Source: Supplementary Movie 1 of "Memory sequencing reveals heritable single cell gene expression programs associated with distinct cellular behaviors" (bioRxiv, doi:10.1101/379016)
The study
The authors ask how long differences in gene expression between single cells of a clonal cancer cell line last relative to cell division. They use RNA sequencing of expanded clones, and follow selected genes by imaging.

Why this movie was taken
To follow one gene product, NGFR, directly in living human melanoma cells (WM989-A6-G3 derivative), growing without drug. One endogenous NGFR allele carries a fragment of split mNeonGreen2; the rest of the protein is expressed separately, so cells fluoresce where tagged NGFR is made. H2B-iRFP670 labels nuclei for tracking. There is a single panel titled "Spatial Distribution", with X and Y axes in µm but no numbers, scale bar or clock. From the methods, blue is probably the nuclear marker and grey-white NGFR-mNG2; green dots probably mark tracked cells, perhaps one lineage (no key is given). Straight seams suggest stitched tiles. 60x; NGFR imaged every 6 h and nuclei every hour for 8.75 days; the interval between movie frames is not stated (34 frames).

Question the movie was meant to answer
How does the NGFR signal behave over time in individual cells and their descendants?

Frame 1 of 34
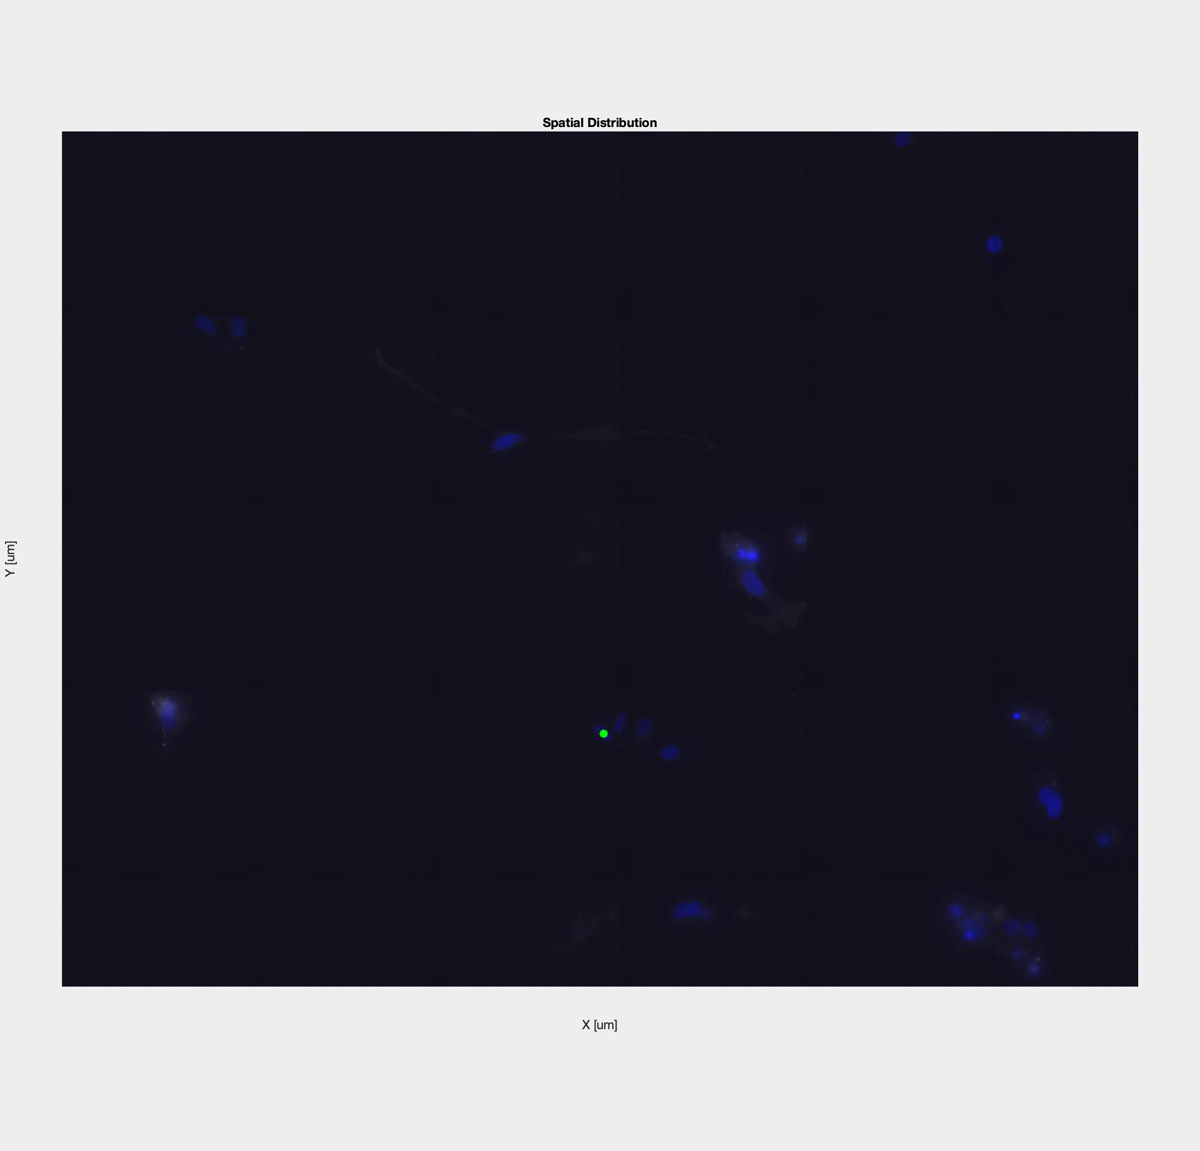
These are WM989 human melanoma cells, an oncogene-driven line descended from the neural crest lineage, growing without drug. NGFR is a neurotrophin receptor of the plasma membrane; in other melanoma lines, cells already expressing it strongly before treatment resist BRAF and MEK inhibition [PMC7414147]. Here one endogenous allele makes NGFR carrying a fragment that completes mNeonGreen2, so the signal reports accumulated receptor protein. It therefore lags transcription, and falls as protein is degraded or divided between daughters. The experiment asks whether a cell's NGFR level is passed to its descendants over several divisions or drifts quickly.

At the start the cells are sparse, as single cells and small groups, leaving space for lineages to expand. NGFR already differs between cells: most nuclei have no detectable signal around them, while a few cells show it. A small group above the founder carries weak receptor around its nuclei and in a lamella. Fainter signal outlines a bipolar cell with long, thin processes, a dendritic shape common in melanoma cells, and fits receptor spread over the membrane. A compact cell at the far left looks brightest, though rounding or autofluorescence could concentrate signal. Small, intense H2B spots in some groups may be condensed chromatin of dying or dividing cells. The marked cell, probably the founder of the tracked lineage, sits beside three other nuclei and shows no clear NGFR.

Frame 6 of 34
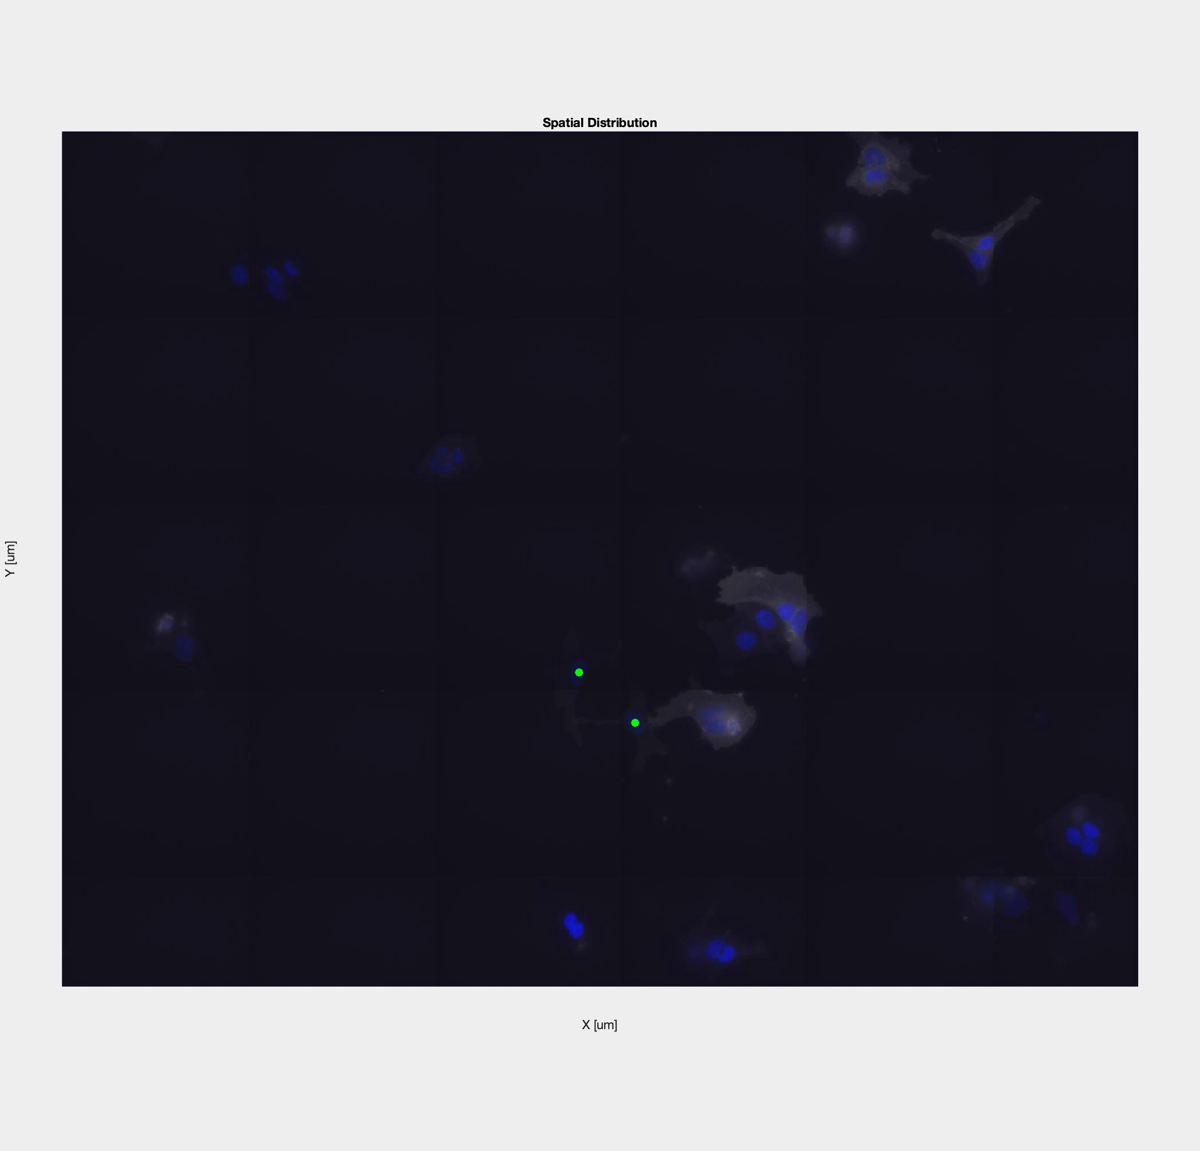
Several cells are now accumulating NGFR, while the tracked lineage has divided and stays low. The founder's marker became two about midway through the interval, and the daughters have since crawled apart, with at most faint signal in thin processes around them. If movie frames follow the 6 h NGFR schedule, this took roughly 30 h.

Beside them, an unmarked neighbour went from barely detectable to clearly NGFR-positive, and a cell in the already weakly positive group above now outlines a broad lamella with receptor. Spreading thins the signal, so its brightening probably reflects new synthesis outpacing turnover. Near the upper edge, a single nucleus became two, probably by division, and NGFR appeared around the pair afterwards, so it was not simply inherited protein.

The bipolar cell retracted its long processes without brightening, so its early trace of NGFR did not foretell a rise. It is now rounded, with its chromatin in several clumps, so it may be in mitosis; a lobed nucleus is the alternative. The compact bright cell dimmed to a blurred body beside a nucleus, making debris or autofluorescence more likely there.

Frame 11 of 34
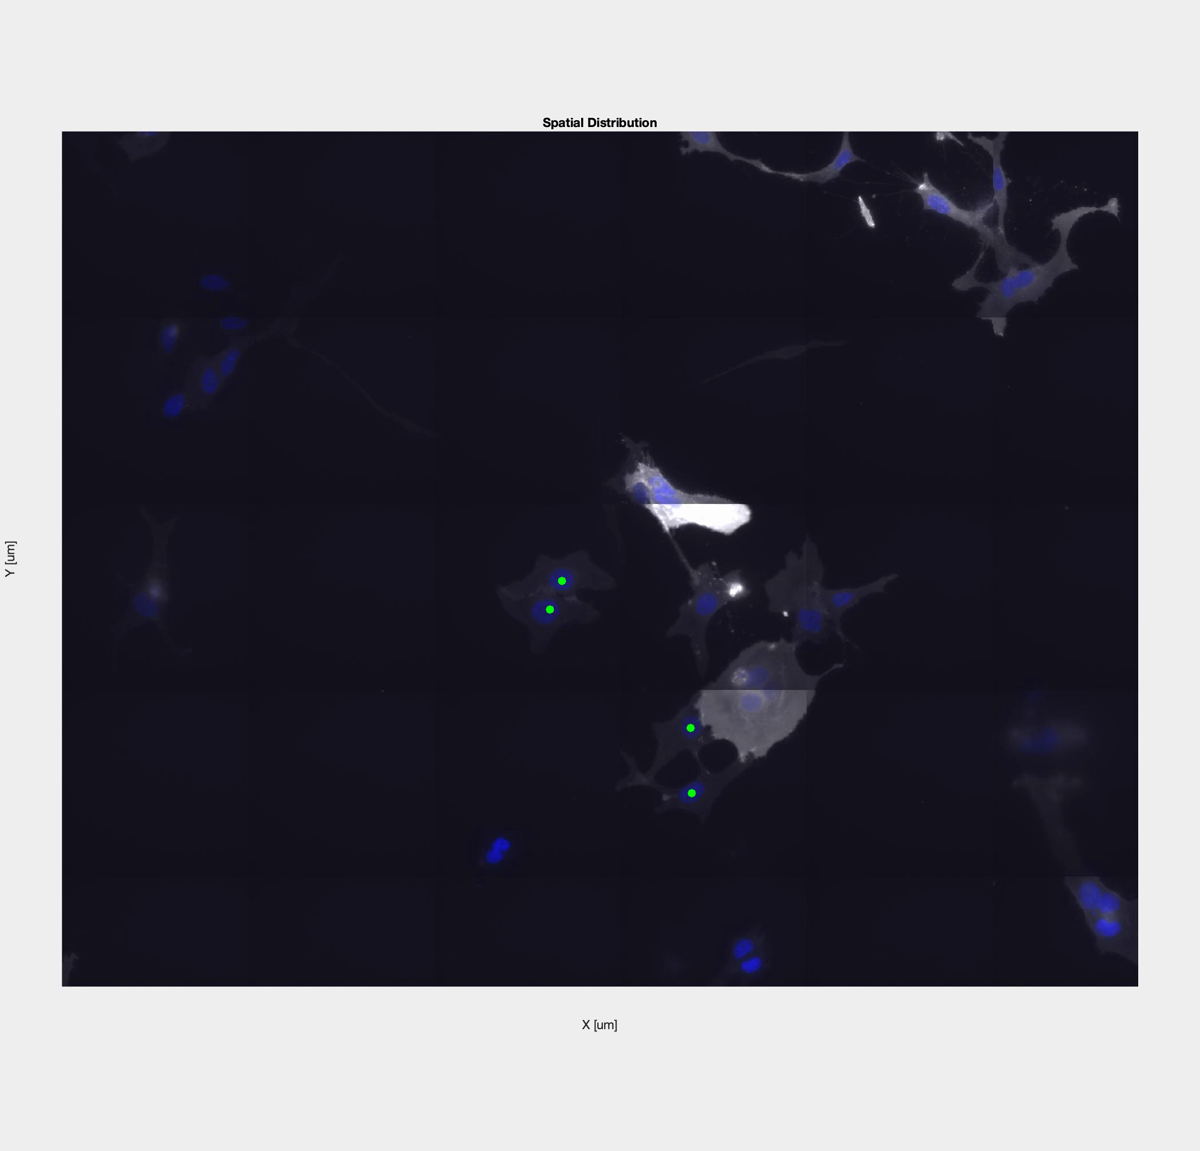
The marked lineage is now in its second generation and its NGFR is faint but rising: both daughters divided about midway through the interval, giving four cells. Signal around their nuclei has climbed several-fold from the near-zero level of the first pair, while the dimmest unmarked cells have not changed, so the lineage is probably beginning to make receptor. The roughly matched timing suggests the sisters kept similar cell cycles. One new pair touches a broadly spread, NGFR-positive cell without matching it, so contact alone does not equalise expression.

In the upper-right family, every clearly visible cell carries NGFR as the nuclei increase and long processes link them. Division alone would dilute the receptor, so these cells probably keep synthesising it, consistent with a heritable state.

The brightest cell appeared above the central group as a bipolar cell, rounded up, then respread, now with apparently two nuclei, which suggests mitosis. It may be the earlier lamellar cell contracted or a blurred body coming into focus, so its rise is uncertain; the intensity step along the tile seam further exaggerates it. The old bipolar cell re-extended with two nuclei in one body, so its rounding was mitosis, probably with delayed or failed separation. It then joined the upper-left group, still low.

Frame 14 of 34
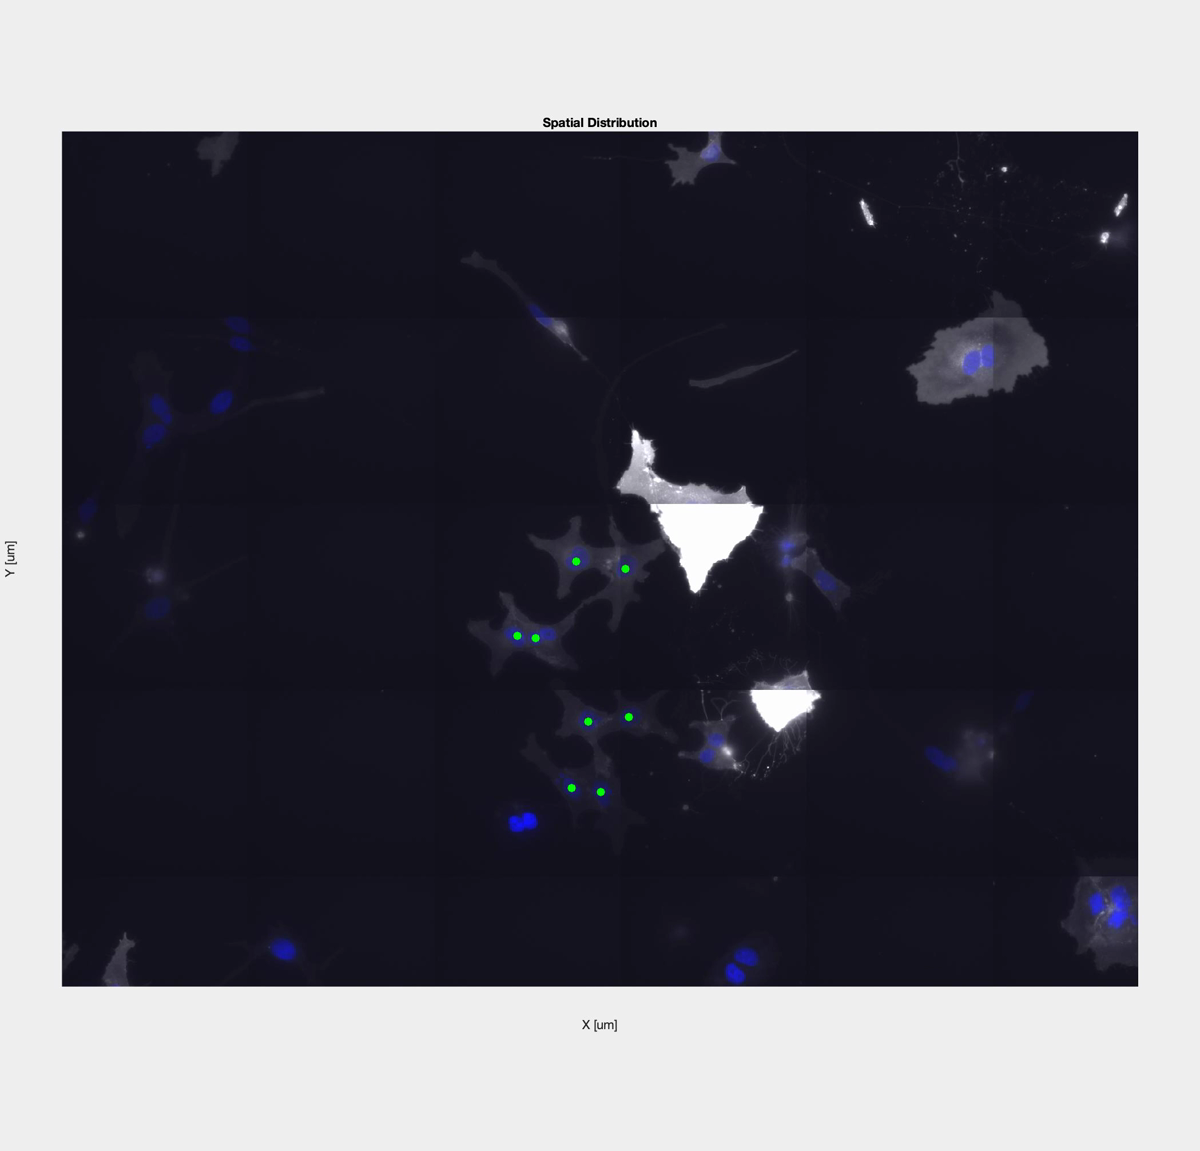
The marked lineage has completed a third, almost synchronous round of division while its NGFR keeps creeping up. Its four cells became eight, with three of the divisions finished one frame before the last. If frames are 6 h apart, cycle lengths still match closely after three generations. Average signal has about doubled over the interval, mainly in the upper branch; dilution by division should lower it, so this points to slow synthesis. None of the descendants has switched on strong expression.

The brightest cell nearby stayed brilliant while broadly spread, so a blurred body is now unlikely. It probably holds a large receptor pool, although the seam exaggerates it. Its two nuclei were still side by side one frame ago, which fits a binucleate cell as well as recent mitosis.

The lamellar NGFR-positive cell also holds a cluster of three or more nuclei or nuclear lobes. It brightened while enlarging, so it was gaining receptor, then abruptly contracted, leaving radiating retraction fibres. Contraction concentrates membrane signal; it may be entering mitosis or dying.

The upper-right network has dispersed, probably partly out of view, leaving fine, NGFR-bright membrane traces. A remaining cell has flattened around paired nuclei and is still clearly positive.

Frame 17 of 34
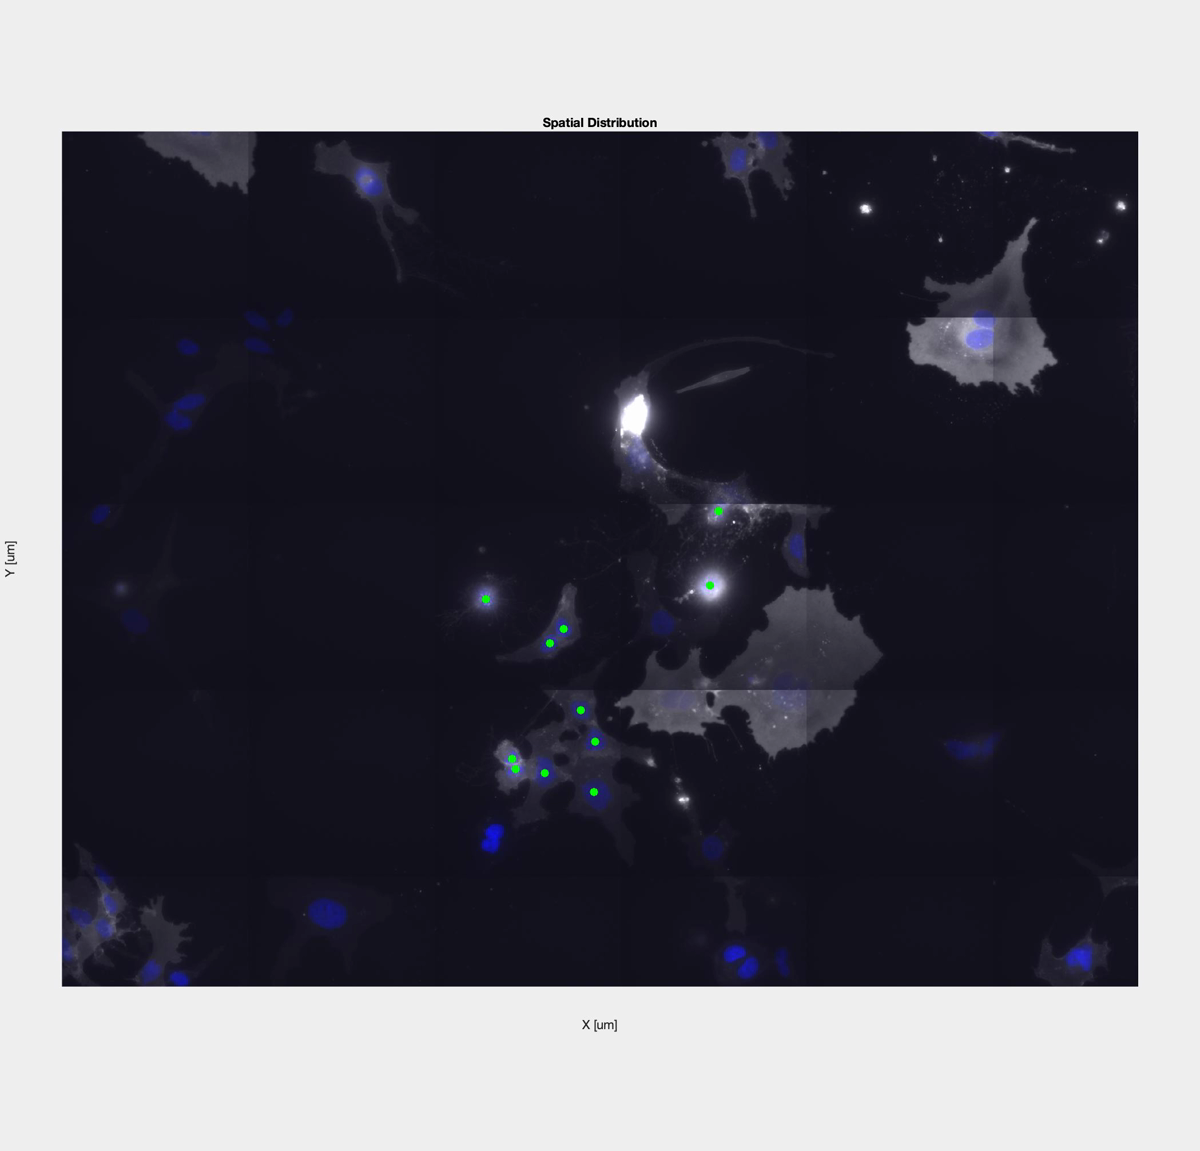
NGFR-high cells are taking different paths while the tracked lineage enters its fourth round of division. The lamellar cell re-extended from its contraction, then gave way to two neighbouring NGFR-positive cells. It was already multinucleate, and one frame ago the smaller product held two nuclei and the larger a lobed cluster. It may therefore have divided irregularly, or existing nuclei were shared as the cell pulled apart. Either way, both products inherited receptor: each is dimmer than the contracted mother, but their summed signal roughly matches hers just before she contracted, and they stay above most tracked cells.

The brightest cell did not divide visibly. Its membrane became ragged and perforated, then it collapsed to a compact body, shedding NGFR-rich fragments onto marked cells. Death is likely, though violent retraction is possible.

The lineage went from eight to eleven in the last frame step; two fresh pairs still touch. Two other marked cells are round and bright, probably because mitotic rounding concentrates membrane signal; adhering fragments may add to one. Neither yet shows NGFR induction.

The flattened upper-right cell has kept its paired nuclei, which favours binucleation. It has brightened by nearly half while spreading, so it is still accumulating NGFR.

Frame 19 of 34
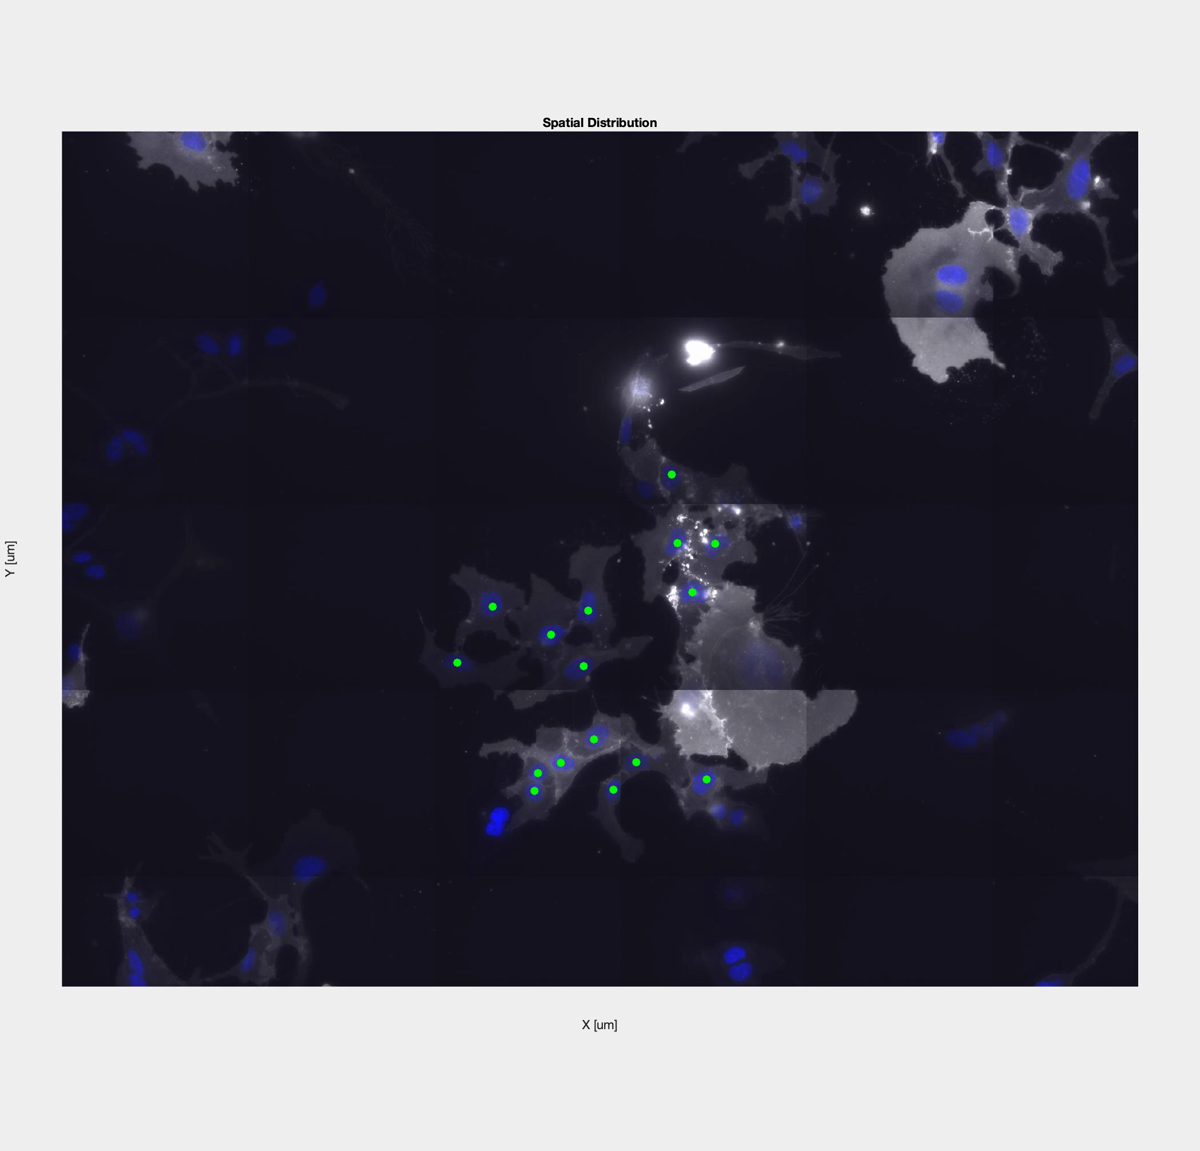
The tracked lineage has completed its fourth round of division, going from eleven to fourteen to sixteen cells. Both round marked cells became dim, spreading pairs, so their brightness was mitotic rounding rather than NGFR induction. This round spanned about three frame steps from the last eight-cell stage, so sister cycles remain similar but are drifting apart. The lower descendants look somewhat brighter than the left group. Each tile fades about twofold from top to bottom, which explains much of this, but a modest excess remains once that is allowed for.

Upper descendants now carry intense clumps around their nuclei while their lamellae stay dim, which fits receptor-rich debris stuck to them or engulfed, not their own expression. The collapsed source shifted along its arched process, leaving a dimmer nucleated cell behind. Its saturated signal hides any nucleus, so death remains likely but unproven.

Both NGFR-high sisters stay positive; the smaller has contracted, concentrating its membrane. NGFR-positive cells from beyond the upper-right edge now touch the binucleate cell, which is undivided and still brightening as it spreads.

